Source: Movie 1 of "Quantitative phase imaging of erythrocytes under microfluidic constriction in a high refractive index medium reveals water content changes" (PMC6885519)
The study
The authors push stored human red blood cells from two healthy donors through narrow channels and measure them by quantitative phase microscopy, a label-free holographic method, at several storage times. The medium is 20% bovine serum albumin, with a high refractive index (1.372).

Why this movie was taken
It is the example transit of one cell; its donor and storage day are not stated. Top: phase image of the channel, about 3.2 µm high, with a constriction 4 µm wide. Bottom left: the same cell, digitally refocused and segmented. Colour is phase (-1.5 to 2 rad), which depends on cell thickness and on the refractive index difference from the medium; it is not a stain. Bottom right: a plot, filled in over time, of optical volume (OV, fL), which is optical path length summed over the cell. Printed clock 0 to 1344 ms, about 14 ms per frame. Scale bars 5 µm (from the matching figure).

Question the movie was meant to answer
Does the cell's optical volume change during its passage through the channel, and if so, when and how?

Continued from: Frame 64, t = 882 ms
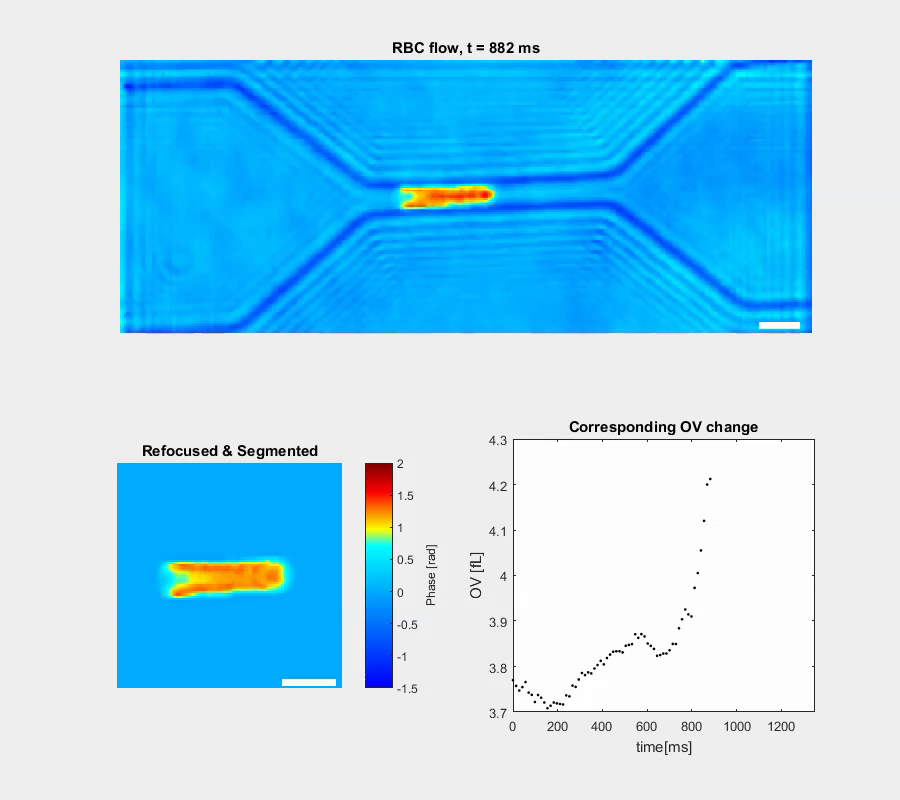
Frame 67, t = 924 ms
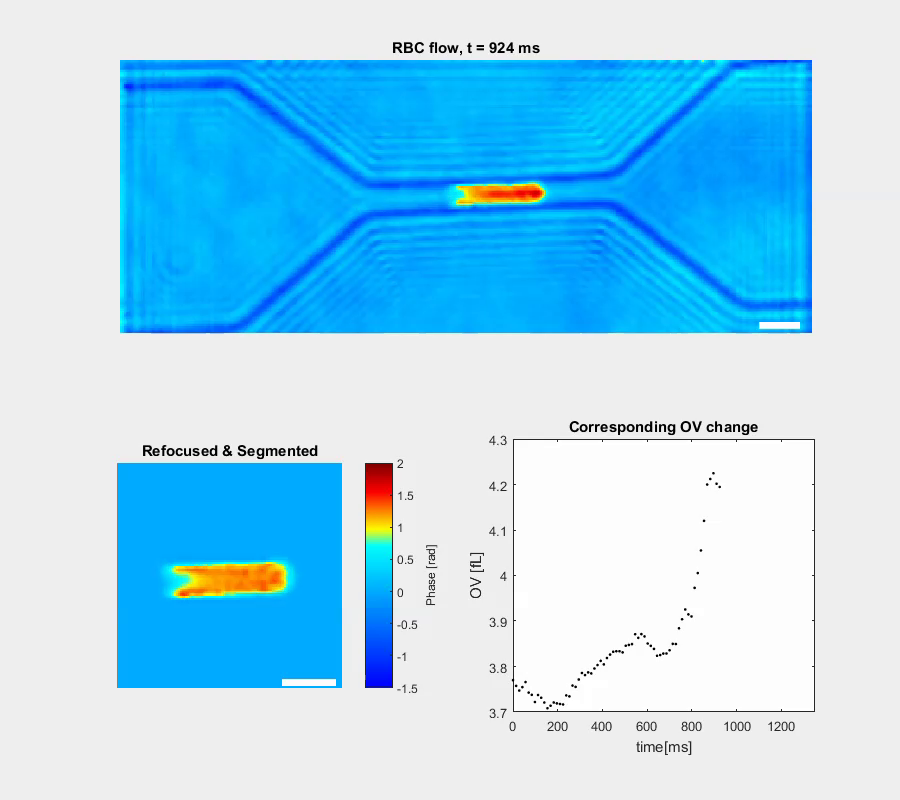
The red cell has reached a nearly steady state in the constriction: it is carried along as a folded plug and no longer being squeezed further. It travels about 6–7 µm in 42 ms (roughly 150–160 µm/s), and its length stays near 11–12 µm, so any stretching has ended. The two trailing limbs and the notch between them persist. The membrane and spectrin skeleton therefore hold the fold under constant confinement, probably with a thin lubricating film of medium along the walls.

Optical volume edges up to about 4.22 fL at 896 ms, then eases to about 4.20 fL. These last steps are barely above the scatter, so this looks like a plateau about 13% above the minimum, and the earlier slowing was its start. Water loss continuing at the entry rate is now excluded. The signal follows how much of the cell is confined rather than time spent inside. The empty channel's own phase here is strongly negative, about −0.25 rad beneath the cell, and is already absent from the segmented cell, so a simple added wall signal cannot produce the plateau. A rapid volume change that has reached its limit fits; so does an error of about 0.07 rad in light passing cell and walls together, a known difficulty where channel polymer and medium differ in refractive index (PMC7915968).

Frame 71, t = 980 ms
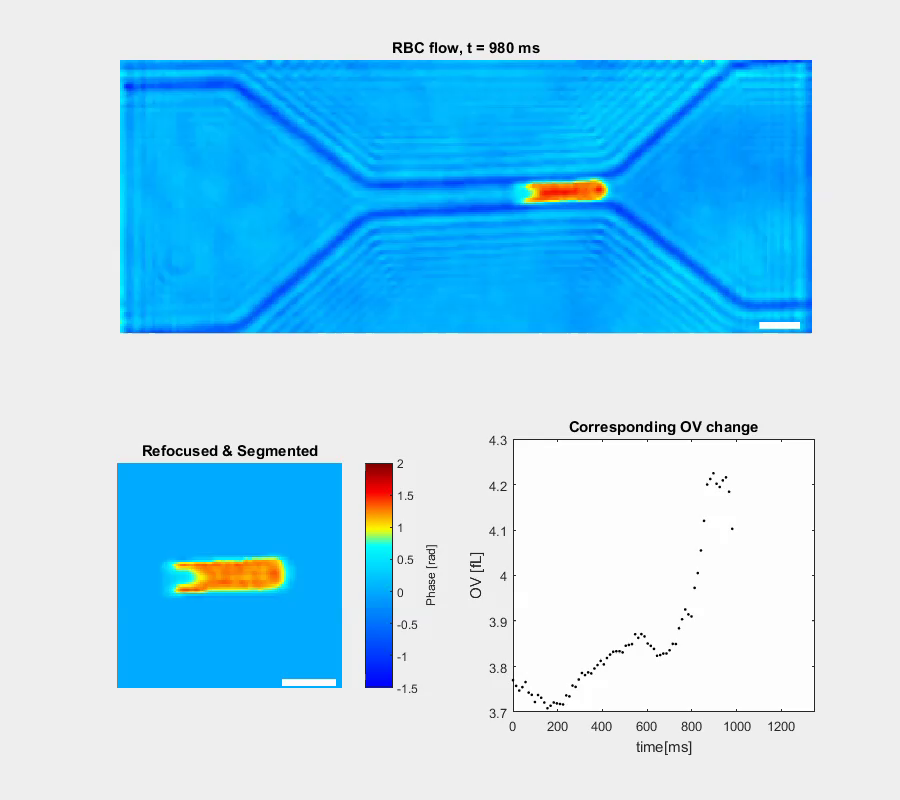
The red cell has crossed the constriction and its front now arrives at the exit, where confinement is about to ease. It travels nearly 8 µm in 56 ms, roughly 140 µm/s, a little slower than before. Front and rear move almost together and the thick body stays near 11–11.5 µm long, so the membrane and spectrin skeleton still hold the folded plug, with its rear notch slightly deeper.

Optical volume confirms the plateau at about 4.20–4.22 fL through 952 ms, then slips to 4.185 and drops to 4.10 fL in the final step, well beyond the scatter. As water uptake, the whole fall would need about 3 fL, most of it within 14 ms. It starts while nearly all the cell is still confined, so my link to the confined fraction is only approximate. The empty-channel phase beneath the cell does not change here, so the fall is not a change in the wall's own fringe. The unrefocused channel image, summed over the cell, shows no step at this moment, so the abruptness probably comes partly from refocusing or outlining the cell; some rehydration as pressure falls cannot be excluded.

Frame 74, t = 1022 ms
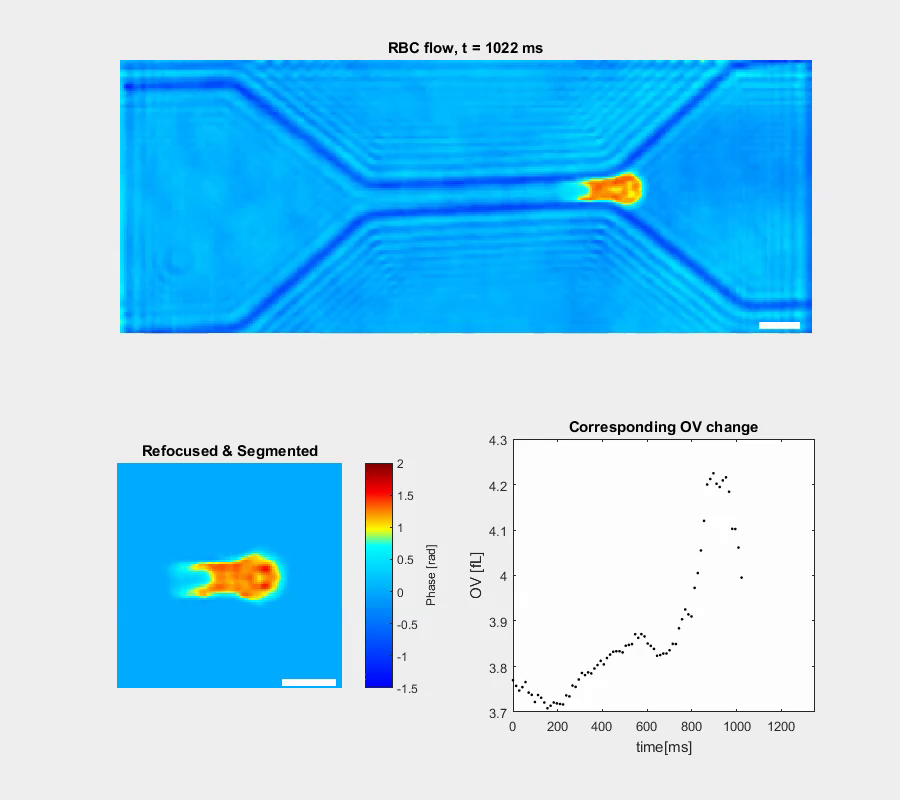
The red cell is leaving the constriction and unfolding from the front, widening as confinement ends. Its front slows to about 100 µm/s in the spreading exit flow while its thick limbs, still in the fast narrow stretch, keep about 160 µm/s, so the thick body shortens from about 10.5 to 8–8.5 µm. A thin membrane tail lags behind it, leaving the whole cell about 11 µm long, down from about 12. From about 1008 ms the front swells into a rounded head, with a thick core roughly 4.4 µm wide by 1022 ms, while the trailing limbs grow fainter. Haemoglobin solution is probably moving forward into the head as the stretched spectrin skeleton recoils, emptying the tail.

Optical volume holds at 4.10 fL at 994 ms, before the head is obvious, then falls to 4.06 and about 4.00 fL as it expands. With about 40% of its length outside, the cell has almost exactly the value it had on entry with the same share outside (4.01 fL). Such matching values argue against a slow, lagging response. As water uptake, this interval needs about 3 fL; rapid rehydration, or an optical error that depends on how much of the cell lies between the walls, could both explain it.

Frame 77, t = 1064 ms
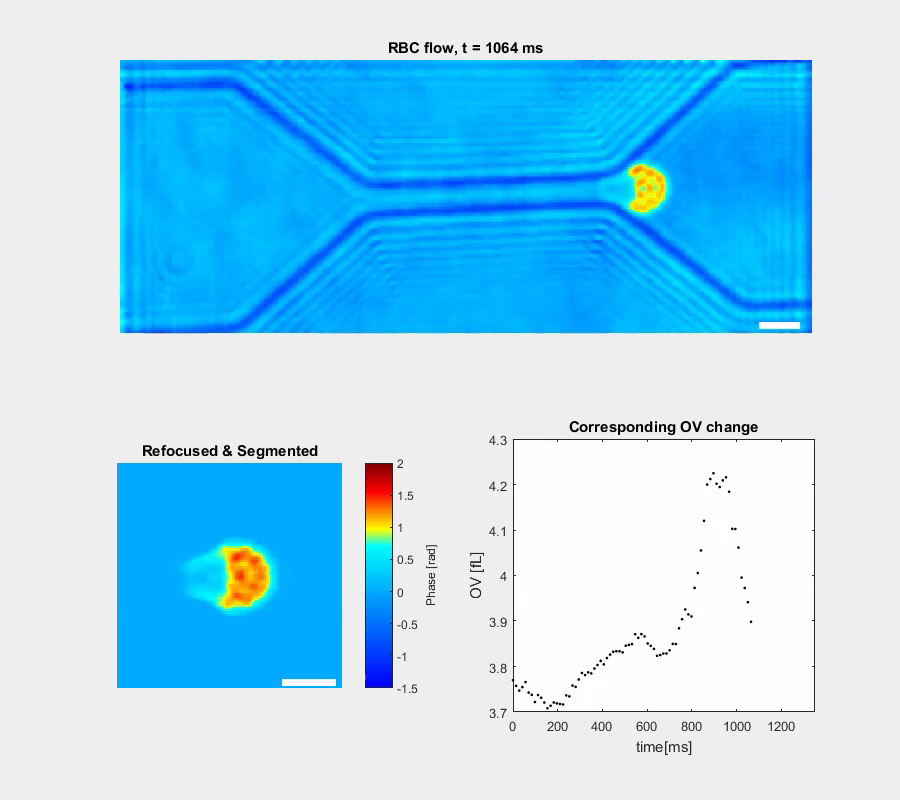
The red cell is now springing open as its haemoglobin-rich body clears the constriction. The front spreads into slower flow at about 70–80 µm/s while the thick rear catches up, so the cell, including its faint tail, shortens from roughly 11 to 9 µm and its thick body widens from about 4.5 to 6–6.5 µm. The thick limbs move forward at about 150–170 µm/s over the first 28 ms, about as fast as the plug travelled inside but faster than the thin tail behind them (about 130 µm/s). Haemoglobin solution is therefore probably being drawn forward out of the tail as the membrane and spectrin skeleton recoil. A thick, concave-backed cap remains, trailed by thin membrane whose end is still in the mouth. The thick side leads as before, but the cap is now symmetric about the flow axis, whereas the original crescent faced nearly 40° to one side.

Optical volume falls steadily from about 4.00 to 3.90 fL, back within its immediate pre-entry range. As water uptake, this needs about 2.5 fL. It keeps falling after the thick body has left, so relief of its confinement is not the only possible cause; lagging rehydration or nearby walls could contribute. Counting a wider margin around the cell gives a similar fall, so an undercounted tail is unlikely.

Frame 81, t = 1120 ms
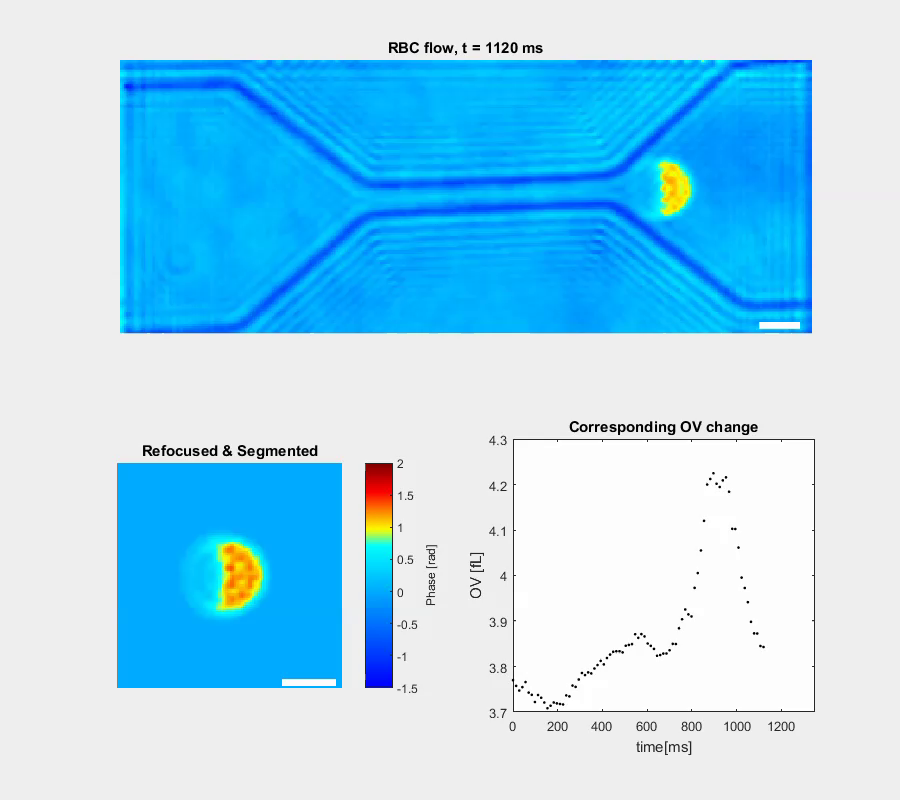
The red cell has sprung back to a round outline now that its tail is free, but its contents remain unevenly spread. The trailing membrane pulls out of the mouth and rounds up by about 1092 ms, and the cell goes from roughly 9 by 7 µm to about 8 by 8 µm. The recoiling spectrin skeleton probably drives this, helped by the diverging flow, which slows the cell to about 55 µm/s and widens it sideways. The concave back of the thick cap flattens into a half-disc, leaving the rear half thin, so haemoglobin solution has not refilled it.

Optical volume falls more slowly, from 3.90 to about 3.84 fL, matching its value in the inlet taper. As water uptake, this would need about 1 fL. It levels off as the rear rounds up, with no rebound. The near-complete reversal argues against haemoglobin loss, but fits either rapid rehydration or an optical error that vanishes once the cell leaves the walls.

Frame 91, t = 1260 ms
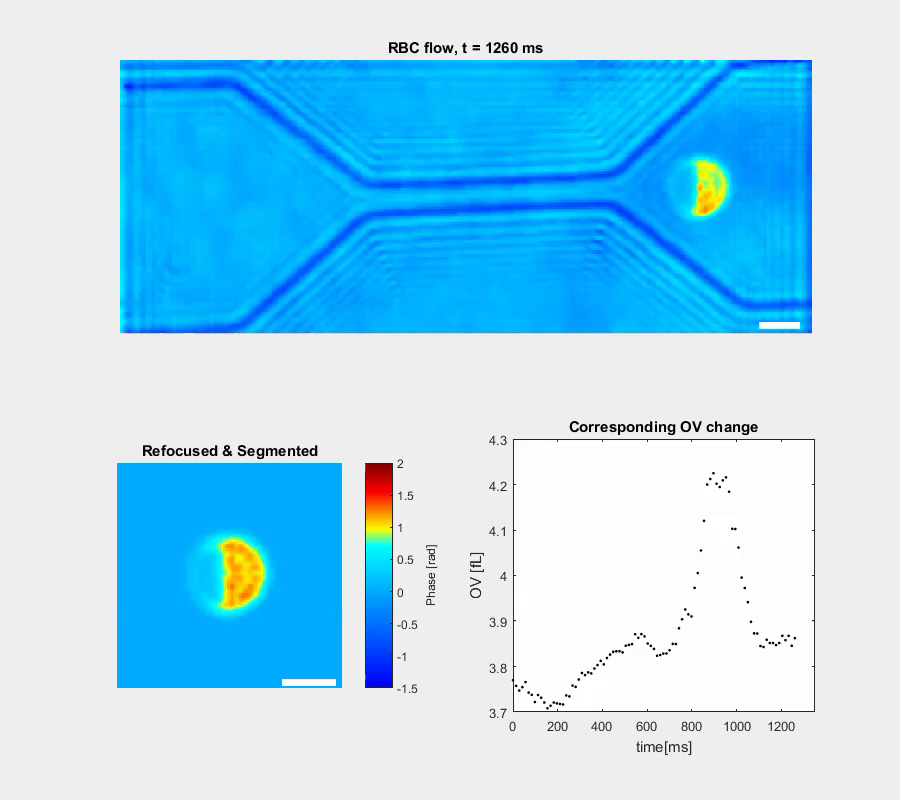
The red cell has finished its fast recovery and is again carried passively through the widening outlet, slowing from about 45 to 30 µm/s as the flow spreads. Its outline simply stays round, about 8 µm across, so the membrane and spectrin skeleton show no lasting deformation. The thick half stays in front with a nearly straight rear edge that barely changes over 140 ms. The thin rear half therefore looks like a stable form under these conditions, not a brief lag in haemoglobin refilling, although the original notched crescent has not fully returned.

Optical volume stops falling and holds at about 3.84–3.87 fL, so the fall ended as the rear rounded up. Any rehydration was over within about 50–60 ms of the thick body leaving. This level is about 2% above the starting value but matches the inlet taper, so the squeeze left no clear net change and no sign of haemoglobin loss. The plateau fits either rapid, reversible water exchange or an optical error present only between the walls.

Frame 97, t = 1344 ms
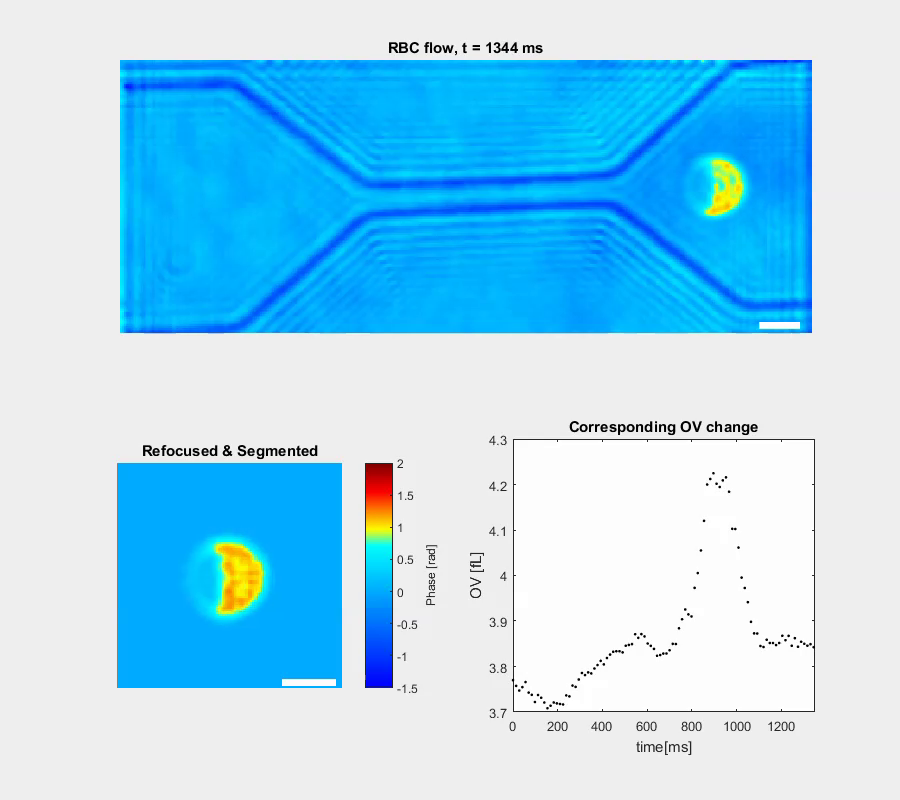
The red cell is again a passively carried, round cell. It slows to about 22 µm/s as the outlet flow spreads, close to its inlet-taper speed. The rear edge of its thick half changes from nearly straight to slightly concave, with longer tips, partly returning toward the original leading crescent. If this lasts, it weakens my view of the half-disc as a stable form: slow membrane relaxation probably continues after the fast spectrin recoil, though the change is only about 0.1–0.2 µm. Red cell membranes are reported to relax over about 100–300 ms (PMC7303906), so it is not unexpectedly late.

Optical volume stays flat, ending near 3.84 fL, similar to its value at this distance before the constriction (3.83–3.87 fL). The cell therefore shows no net change across the squeeze and no sign of haemoglobin loss. Its optical volume does change in transit, rising about 9–10% above this level as it enters, holding, then falling on exit. Fast, reversible water exchange would fit. The wall's own fringe would not, because it is negative and already removed, but an error in light scattered by cell and walls together still could. Separating them needs independent volume measurements, or a rigid bead of known optical volume sent through the same channel.

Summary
A red cell passes a gap narrower than itself because its soft membrane and spectrin skeleton enclose fluid haemoglobin solution with surface area to spare. Here flow carried a round cell, about 7.5 µm across with a thick leading crescent, passively down the inlet. The converging taper began to stretch it from about 400 ms, and its wall-facing side flattened from about 640 ms. It reached the constriction near 784 ms, swinging its thick side by about 40° into line with the channel, and was fully inside by about 868 ms. There it became a folded plug 11–12 µm long, gliding at about 150 µm/s with two trailing limbs, and showed no sign of sticking. Its front widened at the exit from about 1008 ms, its thick rear moved forward out of a thin trailing tail, and its outline was round again by about 1120 ms. The thick part still led, but as a half-disc rather than the original notched crescent. Haemoglobin solution was probably redistributed during folding and recoil. Optical volume rose with entry, held inside and fell around exit, with no sign of lasting haemoglobin loss.

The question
Yes: optical volume changes, and mostly reversibly. It drifts from 3.77 to 3.71 fL, then up to 3.87 fL, before confinement, alongside a background shift large enough to explain this. It climbs from about 3.85 fL at 728 ms, most steeply during entry (798–868 ms; see 840 ms), and plateaus at 4.20–4.22 fL until about 952 ms. It then falls (see 1022 ms) to 3.84–3.87 fL by about 1110 ms and stays there. The peak is 9–10% above that final level, or 12% above the start. Values at matching confined fractions on entry and exit are nearly the same. The movie answers whether and when clearly for this cell, but how only partly. About 10 fL of reversible water loss would fit. The wall's own fringe cannot explain the rise, being negative and already removed from the segmented cell, and neither can faint edges being missed. An error in light scattered by cell and walls together, averaging about 0.07 rad, is not excluded.

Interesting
1. The plateau begins as entry ends, and most of the reversal takes about 150 ms. If water moved, this was not the usual Piezo1 route: a model of single capillary transits predicts a change of only about one part in 100,000, starting with swelling (PMC7928492). Pressure-driven flow through aquaporin-1 is fast enough in principle but needs a drive not evident here. Confidence is low. Repeat in a medium matching water's refractive index: water loss should then leave optical volume unchanged, whereas an optical error could remain. Aquaporin-1-deficient cells would test the route.

2. The thick side leads before and after folding, so the cell does not tumble, but it turns by about 40° during entry and comes out symmetric about the flow axis, without turning back by the end. This could reflect membrane shape memory, or simply tilt and flow. I am confident of the turn, unsure of the cause. Membrane-bound beads and three-dimensional imaging in a longer outlet would test it.

3. The outline recovers within about 100 ms, its elongation fading with a time constant of about 20 ms, while the thick region still changes shape at 1344 ms. This suggests fast elastic recoil, or widening by the diverging flow, followed by slower membrane or content relaxation; reported membrane relaxation takes about 100–300 ms (PMC7303906). Confidence is moderate. Stopping flow after exit, with and without diamide to stiffen spectrin, would separate them.

